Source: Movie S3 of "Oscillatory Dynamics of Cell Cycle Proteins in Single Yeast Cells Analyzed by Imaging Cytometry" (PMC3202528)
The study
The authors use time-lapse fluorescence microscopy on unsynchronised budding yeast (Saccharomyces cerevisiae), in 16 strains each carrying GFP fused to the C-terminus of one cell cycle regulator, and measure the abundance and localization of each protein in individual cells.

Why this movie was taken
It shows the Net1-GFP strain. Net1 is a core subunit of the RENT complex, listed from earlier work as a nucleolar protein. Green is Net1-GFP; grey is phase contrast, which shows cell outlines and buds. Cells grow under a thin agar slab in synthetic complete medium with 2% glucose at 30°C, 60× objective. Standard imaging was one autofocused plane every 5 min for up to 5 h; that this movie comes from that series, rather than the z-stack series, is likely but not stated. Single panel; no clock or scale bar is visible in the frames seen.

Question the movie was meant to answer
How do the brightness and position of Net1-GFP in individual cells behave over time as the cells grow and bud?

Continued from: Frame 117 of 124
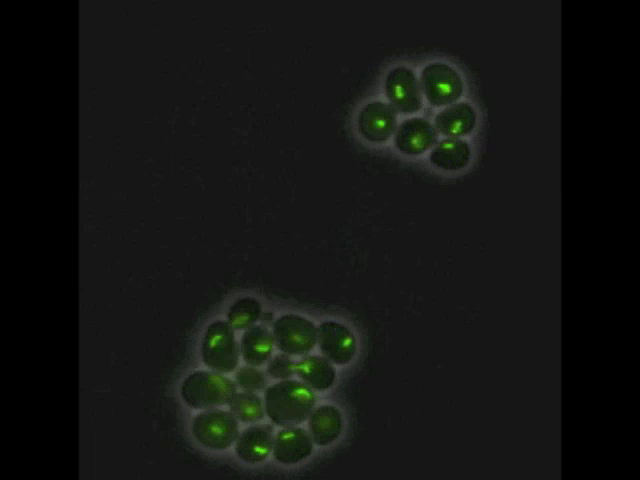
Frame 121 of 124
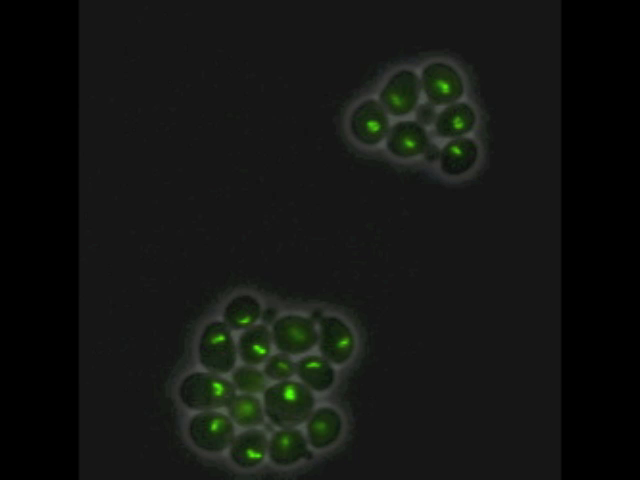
The lower-group cell caught with a Net1 strand through its neck has finished separating its rDNA within one time step. The bridge is gone, leaving a crisp bar at the mother's edge and a dimmer one in the small bud. As at the earlier bridges, Net1 stays on both halves.

The left cell's haze returns as a bright, lobed focus, so her faintness one step earlier was partly defocus. Her whole-cell signal still stays about a third below its level before the bud beside her gained Net1, and that bud keeps a broad Net1 patch, so she has most likely divided and is its parent. The other central bud shows only a diffuse glow facing the largest cell, which could be an out-of-focus nucleolus or stray light from its neighbours; its parent, perhaps the largest cell, remains uncertain. The largest cell's arc rounds into a compact mass, probably by nucleolar rotation or folding.

Start continues in both groups. The tiny body in the upper group has grown, confirming it as a bud, and a second appears beside the bottom daughter. New points at the lower group's rim are probably buds too. None has a Net1 focus.

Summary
Net1 marks the nucleolus, where from other work it binds rDNA, helps silence it and holds Cdc14 inactive until anaphase (PMC2716543). The images change every four frames, giving 31 time points. Growth from four to about 20 cells with a clear Net1 focus, a colony area that doubles in 11–13 images and a largest cell that rebuds about every eight images make 10 min per image more plausible than 5, so the movie probably spans about 5 h.

Each cell keeps one Net1-bearing nucleolus in G1 and while its bud grows empty. The nucleolus often shifts toward the neck, then in anaphase the spindle probably draws part of it into the bud, usually within one image. The first entry comes by frame 29 (about 70 min), a second wave around frames 57–77 (140–190 min), and later divisions become staggered from frame 89 (220 min). Strands at frames 61, 65, 93 and 117 show Net1 travelling on stretched rDNA. Mother and daughter then each keep a compact nucleolus, and many rebud.

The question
Net1 stays nucleolar through growth, budding and division, and reaches buds at anaphase by segregation of existing protein. In twelve divisions measured, the mother's whole-cell signal falls to 61–73% of its earlier level, mother plus bud stay within about 15% of the earlier total, and the bud receives 36–51%. The largest cell then regains what she gave before dividing again, so her total rises and falls with the cycle.

Focus brightness swings two- to threefold even in unbudded cells (frames 5–13 and 41–53), while whole-cell signal changes by about 10–35%. Movement through focus explains most swings. I saw no convincing cell-wide release, though partial dispersal within a cell would also conserve the total. The totals include diffuse background, come from one plane and are approximate, because each image appears scaled to its own brightest point.

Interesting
First, Net1-bearing strands at the neck (frames 61, 65, 93, 117) disappear by the next image. rDNA probably separates late and quickly while keeping Net1. I am fairly confident. Imaging every 30 s with an rDNA array tag and Cdc14-mCherry, in condensin and cdc14 mutants, would test this.

Second, an upper-group bud suspected at frame 77 receives Net1 only at frame 113, nine images later, while two younger buds there receive it within about three to five images (frames 93 and 101–105). The late bud stopped enlarging by about frame 105 and reached nearly 1.5 times the area the others had at entry. Spindle misalignment or a checkpoint delay could hold that mother back; slow bud growth alone would not fit. The delay is clear, its cause a guess. Tubulin and spindle pole markers, with mad2 or bub2 deletion, could separate these.

Third, nucleoli appear as bars, C shapes, spots and a rosette (frame 85), and bars often shorten after division. This could reflect rDNA looping and recoil, or merely viewing angle. I have low confidence in recoil. Z-stacks of Net1 with nuclear envelope and bud neck markers would decide.

